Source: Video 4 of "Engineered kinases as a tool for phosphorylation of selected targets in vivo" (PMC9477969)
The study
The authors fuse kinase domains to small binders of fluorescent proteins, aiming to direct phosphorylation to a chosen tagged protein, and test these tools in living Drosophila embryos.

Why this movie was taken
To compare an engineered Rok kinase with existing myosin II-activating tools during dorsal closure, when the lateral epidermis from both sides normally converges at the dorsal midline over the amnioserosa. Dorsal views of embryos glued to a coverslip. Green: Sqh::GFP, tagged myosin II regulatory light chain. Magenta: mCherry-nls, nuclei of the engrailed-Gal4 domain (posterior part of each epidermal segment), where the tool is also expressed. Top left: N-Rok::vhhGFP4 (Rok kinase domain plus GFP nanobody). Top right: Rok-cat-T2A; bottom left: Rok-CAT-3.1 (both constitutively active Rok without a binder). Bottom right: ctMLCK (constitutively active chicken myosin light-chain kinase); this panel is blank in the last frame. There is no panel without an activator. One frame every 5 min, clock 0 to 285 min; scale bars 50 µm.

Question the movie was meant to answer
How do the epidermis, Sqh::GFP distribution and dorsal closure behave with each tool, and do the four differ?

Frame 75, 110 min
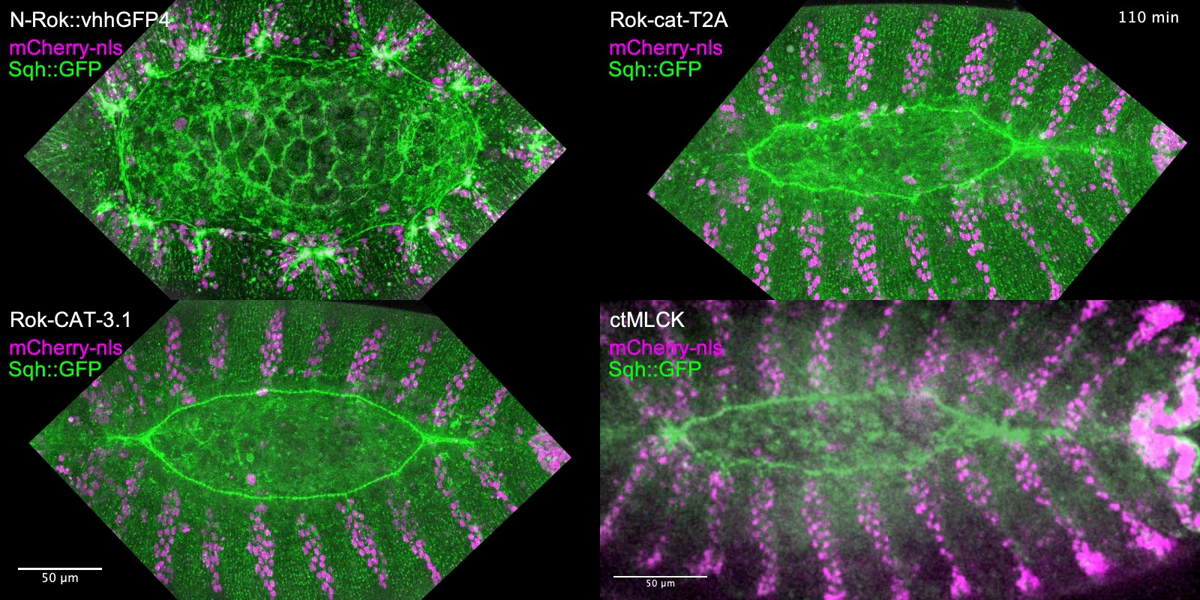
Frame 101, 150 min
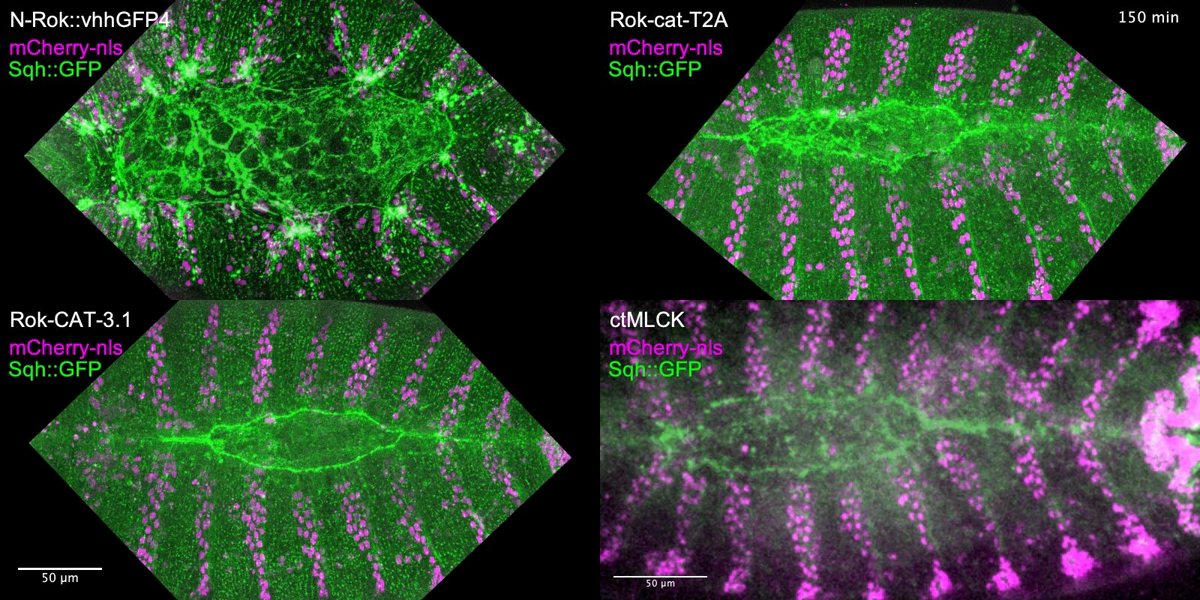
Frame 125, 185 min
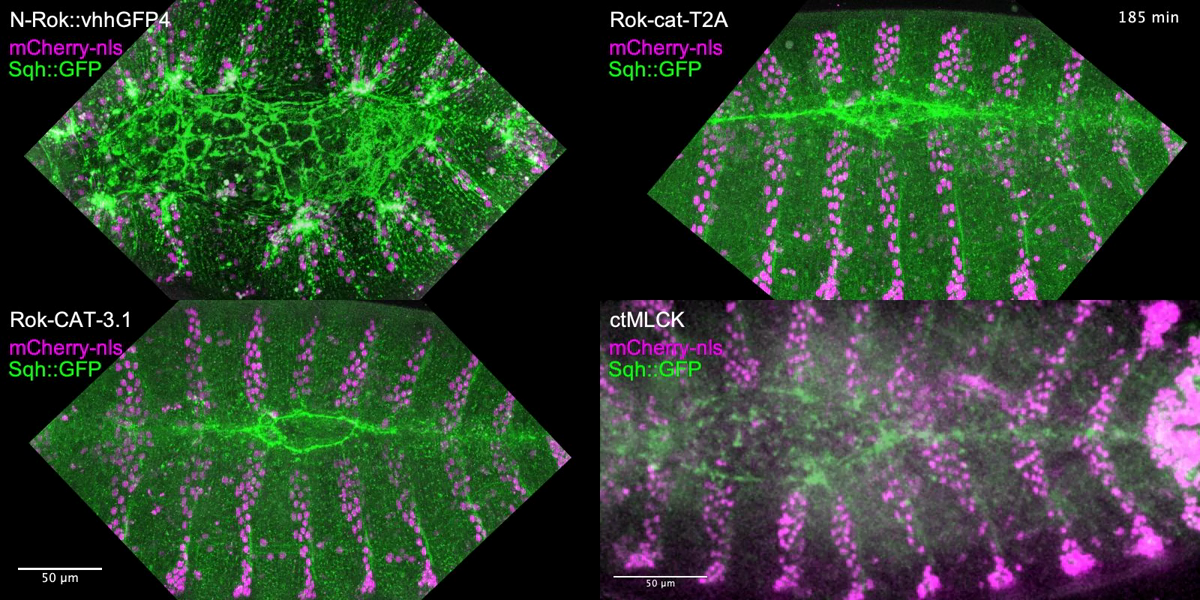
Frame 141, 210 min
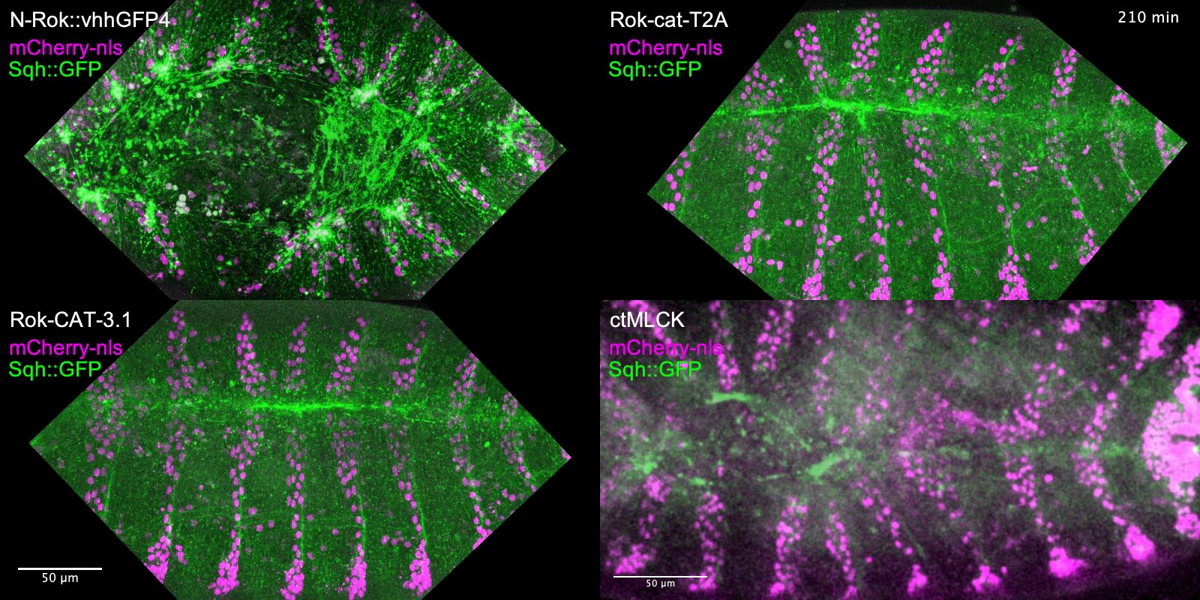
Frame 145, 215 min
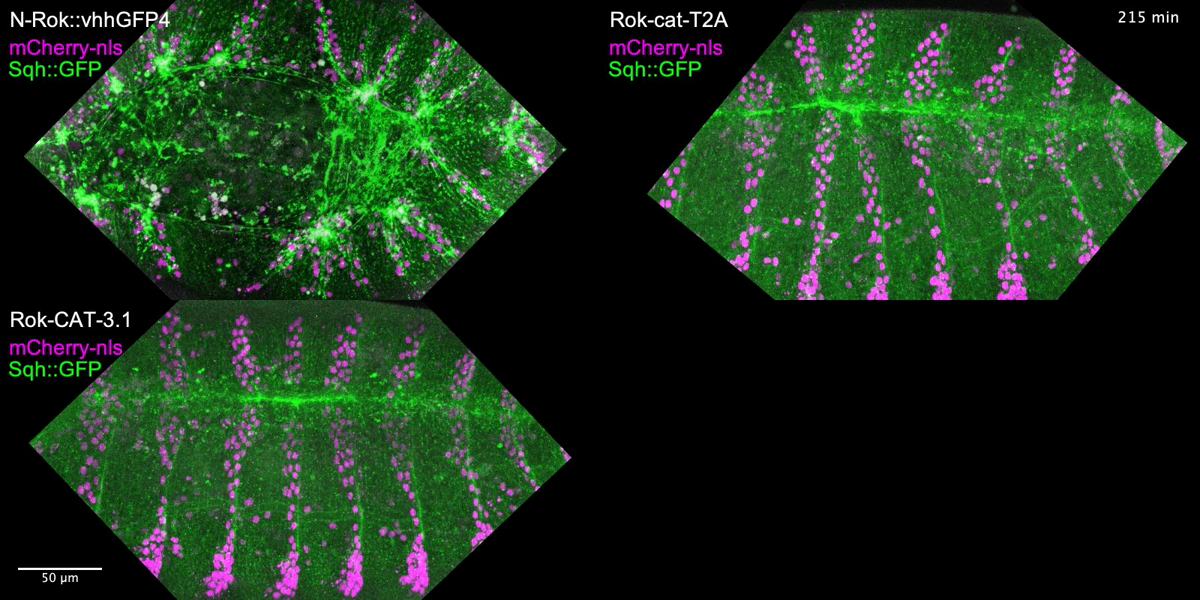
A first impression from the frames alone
Amnioserosa cells round up inside thick Sqh::GFP rings before the sheet tears, although the tool is aimed at the epidermis. Seen: polygonal amnioserosa outlines thicken into cords, central apices become unequal and rounded inside bright rings by frames 109-120, then the rings fragment and a hole opens by frames 125-141. Posterior amnioserosa condenses into a dense mesh instead. None of the other panels shows this ring stage. Established: amnioserosa apices normally shrink by pulsed contraction. Inference: abnormal pull from the engrailed foci may drive junctional myosin build-up in a neighbouring tissue that mostly lacks the driver, so tension would cause the remodelling that leads to rupture. Alternatively, the few large mCherry nuclei over this tissue mark direct action of the tool, or the cells are rounding because they are dying.

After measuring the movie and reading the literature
Fly embryo covering tissue becomes netlike before tearing
In one fly embryo whose skin stripes were forced to contract, the neighbouring covering tissue became a bright myosin net around smaller, at most slightly rounder cells, and later tore, first near one edge rather than in the middle of the net; the cause was not tested.

Untested first: there is no second glued N-Rok embryo, no glued embryo without an activator, and no force, adhesion or death marker. All that follows is one embryo and one tear.

In it, engrailed stripes carrying the GFP-targeted Rok kinase gather into dense Sqh::GFP foci around the amnioserosa. The amnioserosa changes too. Outlines visible at frame 61 become a bright honeycomb, clearest at frames 101-121, with a dense mesh behind it. Ring-like lumens rise from 14 to 43, median lumen area roughly halves and outline contrast rises about 1.6-fold without notable saturation. The netlike stage is real. Other measures are less kind to the first reading: outlines broaden only from about 2.4 to 2.7-3.0 µm with overlapping spreads, ring-to-core ratio is nearly constant, and rounding is a brief peak at frame 115.

The tear does not begin in the middle of the net. No large gap exists at frame 118. Strands go missing at the lower flank at frame 121; the first gap clearly inside the tissue is in its lower third at frame 125, and it joins the margin by frame 128. Dim epidermis blurs the exact starting point, so I claim the lower flank, not the seam itself. Rounded cells still stand above and behind the gap, so the net precedes the tear but is not shown to cause it. Round GFP- and mCherry-positive bodies were at that flank from frame 111; their identity is unknown.

Pull from the foci is plausible. Stretching a normal amnioserosa shifts myosin to junctions (PMC6291457), and the authors presume that gluing adds external tension. But cells there kept their area, here lumens shrink. Unglued N-Rok embryos in Videos 1 and 5 open anteriorly without a visible net, though at far dimmer display. A fainter net in Rok-cat-T2A suggests that ordinary contraction, prolonged by stalling, explains part of it. Of two driver-positive amnioserosa nuclei, one lay on the brightest early cord and one did not, which decides nothing.

The paper prints the honeycomb and the opened embryo in Figure 3b; the passages read do not describe them. Myosin activation within the amnioserosa is known to shrink apices and put myosin at junctions (PMC3997421, PMC12402285), and engrailed-driven RhoV14 leaves dorsal holes (PMC9148979). What is left as new is a setting, with cause open. Glued, stalled, activator-free embryos and cuts between foci and amnioserosa would decide it.

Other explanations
1. Ordinary late amnioserosa contraction, prolonged because closure stalls and seen on a clearer display (30%). For: normal apices shrink; fainter net in Rok-cat-T2A as it narrows; near-constant ring/core ratio; early N-Rok frames are yolk-hazed, later ones clear. Against: ring score 0 in the other panels, but this is haze-limited; outline contrast was not measured there.

2. Direct tool action in driver-positive amnioserosa cells (12%). For: 1 of 2 followable mCherry-positive nuclei sits on the brightest early cord (local green at the 60th-100th percentile of random positions, frames 61-91). Against: the other is at the 22nd-48th percentile; the net covers many mCherry-negative cells. With n=2 this cannot decide, and weak expression without visible mCherry is possible.

3. Dying or delaminating cells (10%). For: lumens shrink; round double-positive bodies at the flank where the gap opens; high myosin promotes caspase-linked delamination (PMC12402285). Against: the net is widespread before these bodies appear. No caspase marker.

4. Pure artefact (3%): saturation, duplicate frames and two dim time points do not account for the trend, though focus change with time is not excluded.

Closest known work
Nearest: PMC6291457 (opened): external stretch of wild-type amnioserosa moves Sqh-GFP from medial area to junctions and stops pulses. Same: junctional myosin in a loaded amnioserosa. Differs: direct stretch, tens of minutes, area about constant, no neighbouring-tissue activation, no tear. Left as new: only the setting (net and tear next to contracting epidermal stripes), in one embryo with cause untested.
PMC9148979 (opened): engrailed-driven RhoV14 in epidermal stripes blocks cell elongation; dorsal holes in cuticles. No amnioserosa myosin in the passages read.
PMC3997421 (opened) and PMC12402285 (opened): ctMLCK in the amnioserosa itself halves apical area (first paper) and puts myosin at junctions (both); autonomous activation.
PMC4718732 (opened): crb mutation, overactive actomyosin, amnioserosa disruption and apoptosis; autonomous.
PMC3174941, PMC9553006: abstracts only.

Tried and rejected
Threshold-based cord width did not change (4.5 px), and profile FWHM showed only a small overlapping rise. Watershed lumens include merged and split cells, so circularity and CV are indicative only. The ring detector separates panels completely but fires on N-Rok epidermis and depends on haze, so its zeros are not proof of absence. The hole map confuses dim epidermis at the lower margin with hole, so the claim was narrowed from 'at the seam' to 'lower flank'. Ring growth versus distance to foci was not done: one embryo, no cell tracks. The ctMLCK panel is too hazy to exclude a net.

